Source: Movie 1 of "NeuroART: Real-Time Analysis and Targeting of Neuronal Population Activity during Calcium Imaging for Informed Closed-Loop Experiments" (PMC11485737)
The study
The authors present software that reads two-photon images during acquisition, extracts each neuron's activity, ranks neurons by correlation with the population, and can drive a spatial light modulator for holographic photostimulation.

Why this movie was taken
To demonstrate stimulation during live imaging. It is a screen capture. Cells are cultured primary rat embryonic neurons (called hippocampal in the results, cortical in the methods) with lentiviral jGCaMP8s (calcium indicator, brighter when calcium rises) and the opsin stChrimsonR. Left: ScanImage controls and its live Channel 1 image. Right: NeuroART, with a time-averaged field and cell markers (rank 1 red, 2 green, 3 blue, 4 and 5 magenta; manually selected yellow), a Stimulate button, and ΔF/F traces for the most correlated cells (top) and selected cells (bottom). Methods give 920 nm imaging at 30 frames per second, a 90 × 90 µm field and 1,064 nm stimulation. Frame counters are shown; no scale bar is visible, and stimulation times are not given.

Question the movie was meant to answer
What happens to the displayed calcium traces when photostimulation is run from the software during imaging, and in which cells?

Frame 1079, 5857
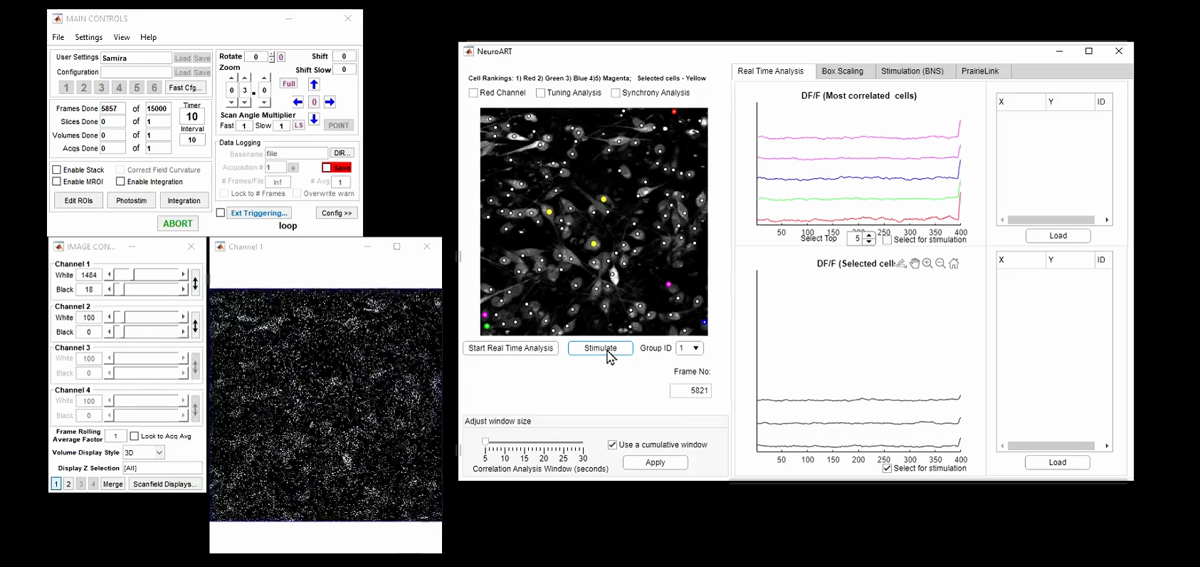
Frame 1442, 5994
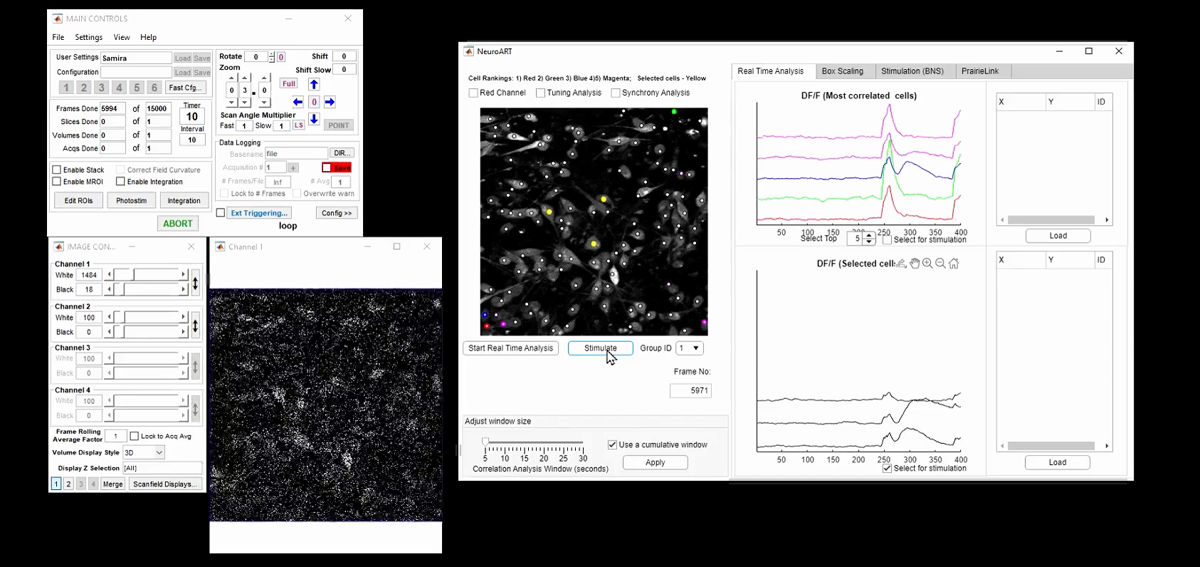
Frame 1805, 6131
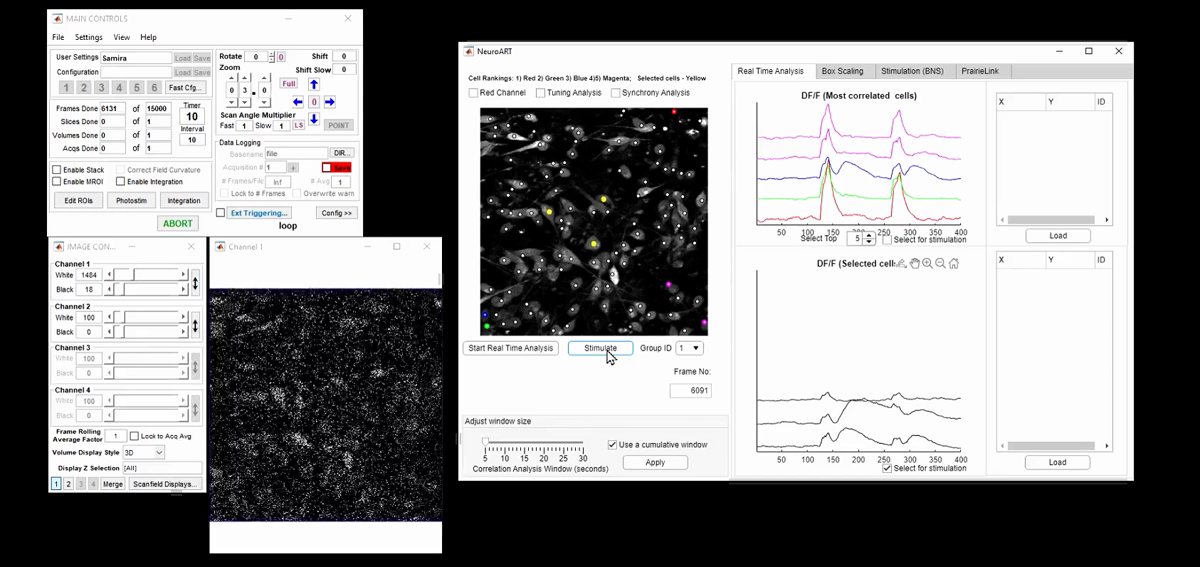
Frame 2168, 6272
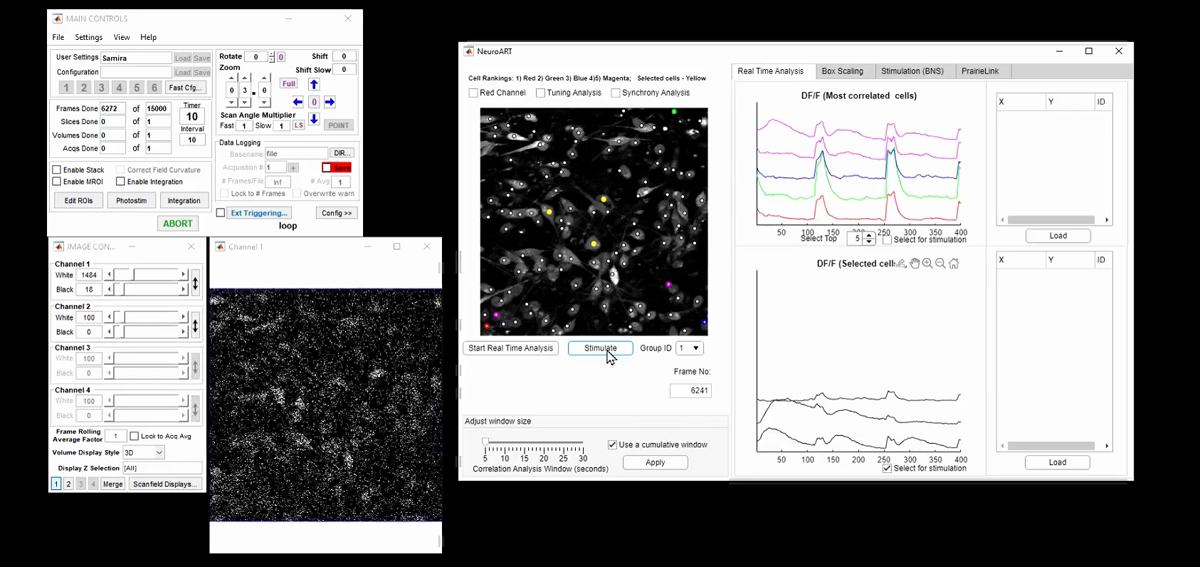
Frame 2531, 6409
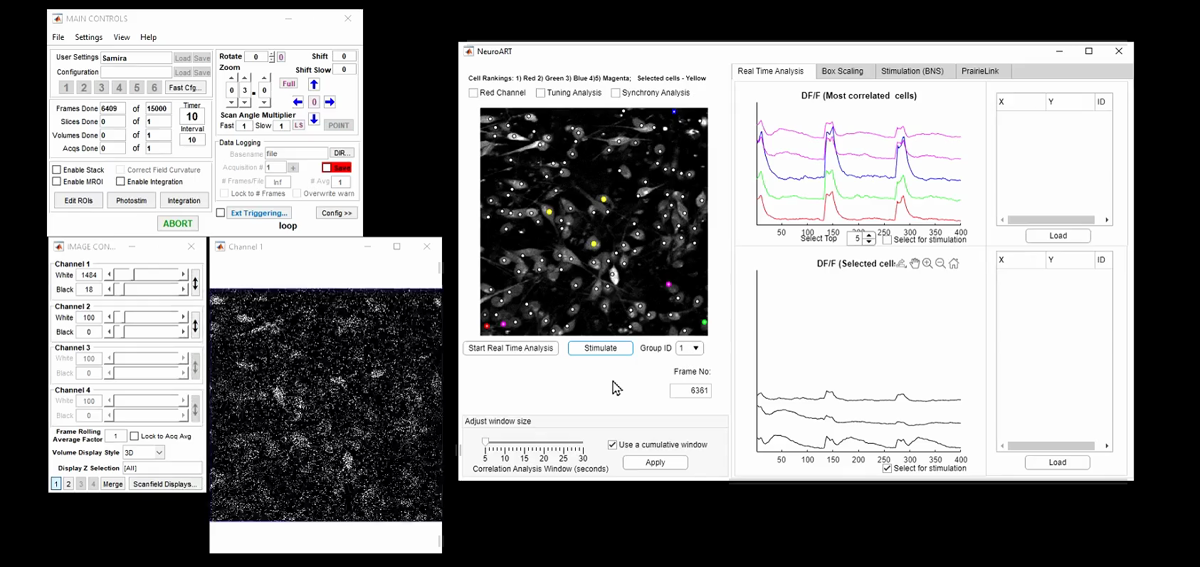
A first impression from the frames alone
Calcium builds up after the light ends, not during it. Seen: after each flood, somata sit at or below their pre-flood level for about 10 frames. Many then double over the next 10 to 40 frames and fade over about 100, while the gaps stay dark. The lowest selected trace shows the same two parts, a brief shared peak and then a separate hump cresting about 50 points after onset. Known: jGCaMP8s follows spikes much faster than this. Inference: the signal is not simply spikes locked to the light. Candidates are recurrent firing, IP3-linked store release, a glial contribution, or infrared warming that releases stored calcium.

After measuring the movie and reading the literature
Neuron calcium signal climbs after stimulation light stops
After each of ten bursts of stimulation laser light, some of the measured nerve cells in one culture brightened slowly over about the next 40 image frames instead of being brightest when the light went off, but the movie cannot say why.

The cause of this effect is untested: the movie has no opsin-free cells, blockers, voltage record or gated detector. What follows is what can be seen in one culture.

Cultured rat neurons carry a fast calcium indicator and a light-gated channel. Ten times, the stimulation laser floods the image for about 15-17 acquisition frames. I measured 63 automatically detected cell bodies. After the first flood, mean brightness went from 54 before to 46-48, then climbed to about 76 by sample 11, while dark gaps barely changed. Half-rise came about 17 and peak about 41 acquisition frames after light-off. At flood 1, 37 of 63 cells rose by more than 20%, falling to 17-36 at later floods, against 0-7 in quiet pseudo-events.

The delay survives correction. The fall just after the light is shared by cells that never respond, so it is not low calcium; detector sag is the likeliest cause, although it varies across the field. After dividing it out, all 37 flood-1 responders were dimmer early than late; 27 were at or below 1.1 times baseline early and 3 were already above 1.2, as were 3 of 18 non-responders. Choosing responders on other floods, the delay is resolved in 9 of 10 floods and not in the tenth. During flood 1, responders showed no extra contrast (p 0.67), though display compression weakens that test.

Some measurements cut against a simple story. True doubling is uncommon (7 of 63). In floods 2-10 the responders start below the non-responders, so the correction is incomplete there. An early rise below about 20% cannot be excluded. The relation to distance from the marked targets was not significant, but p was 0.08 at flood 1. Onsets scatter over about 10-45 frames, broad for one synchronous burst.

Since jGCaMP8 sensors respond in milliseconds, the sensor is not the brake. I favour slow network activity (45%), then laser heating (30%); both are inference. The nearest paper, on opsin-free cultured neurons, shows an infrared dip followed by raised somatic calcium in 7 of 15 cells; ultrasound work shows a similar dip and rise. What remains new is the time course with opsin and 1,064 nm light.

The paper's text does not discuss this. Its Figure 6 plots, for one neuron, crests about a second after many short flashes; Figures 1 and 3 add no timing. Time in seconds is uncertain because the on-screen 8 s interval disagrees with 139 frames at 30 Hz. This is a real, fairly ordinary effect mixed with an instrument artefact.

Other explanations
All causes below are untested.
1. Laser heating raising calcium, 30%. FOR: at 1,064 nm an estimated 370 mW per cell was required; the response is spread across the field; in opsin-free cultured GCaMP8f neurons infrared gave a sharp dip (thermal lens) and then raised somatic signal in 7 of 15 cells per the figure legend. AGAINST: that work used 1,875 nm, far better absorbed by water; no significant dependence on marker distance.
2. Directly driven spikes with slow calcium handling, 15%. FOR: opsin present; Figure 6 evoked peaks lag the flash. AGAINST: calcium should be raised, not near baseline, at light-off (27/37 cells at or below 1.1); distant cells respond. Three of 37 cells early above 1.2 would fit it, but so are 3/18 non-responders.
3. Artefact. For the rise, 8%: AGAINST, responders overshoot about two-fold while non-responders return to about 1.0, difference maps show almost no loss, no shift; FOR, values are clipped display units and the non-responder correction is incomplete in floods 2-10. For the dip, detector sag is likeliest (about 75%): shared, slope 0.72-0.75 against brightness, unrelated to marker distance (p 0.24). Against simple sag: the dip differs by quadrant, 0.77-0.94, and is not a steady function of brightness (0.92, 0.87, 0.74, 0.86). Thermal quenching or lensing remains open.
4. Glia, 2%. FOR: slow. AGAINST: SYN1 construct.

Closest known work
NEAREST: PMC13557455 (opened): infrared on cultured cortical neurons with GCaMP8f; sharp fluorescence loss attributed to a thermal lens, then raised somatic signal in a subset (7 reactive, 8 unreactive). Differs: no opsin, 1,875 nm, rise averaged over 5 s. Left as new here: only the time course after opsin-plus-1,064 nm stimulation (half-rise about 17, peak about 41 frames after light-off) in one culture.
PMC10871046 (opened): focused ultrasound in mouse; thermal dip, then calcium activation peaking about 500 ms after onset. Same dip-then-rise shape; other stimulus.
PMC10062490 (opened): same jGCaMP8s-stChrimsonR pair in mouse cortex, gated 150-300 ms stimulation; decay is fitted from light-off; off-target 45/298 cells attributed to network effects. No delayed rise found in the passages read.
PMC8105372 (opened): infrared with GCaMP6f in vivo; signal immediate and only during light, though it notes earlier studies with onset delay and persistence. Opposite timing.
PMC10060165 (opened): jGCaMP8 half-rises are milliseconds, so the sensor does not explain the delay.
PMC11555060, PMC3805139 (titles and openings only): optogenetics and network bursts in culture; leads, not tests.

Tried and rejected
Focus shift or drift: rejected (at most 0.1 px; difference maps almost all positive). Saturation: rejected for the rise (0.03%). Detector recovery: rejected as the whole rise, likely for the dip. A different target each flood: not detected (modulo-3 permutation p 0.33). Spread from targets: not significant, p 0.08 at flood 1. Extra brightness of responders during flood 1: not found (p 0.67), though compression limits the test; in its first sample responders read 0.79 against 0.69, opposite in later samples (0.59 against 0.66). Cross-flood delay test: failed to resolve flood 10. The automatic peak search in a check was wrong (it ran into the next flood) and is not used. In the first draft I wrote 8 of 15 reactive cells for PMC13557455; the legend says 7 reactive.

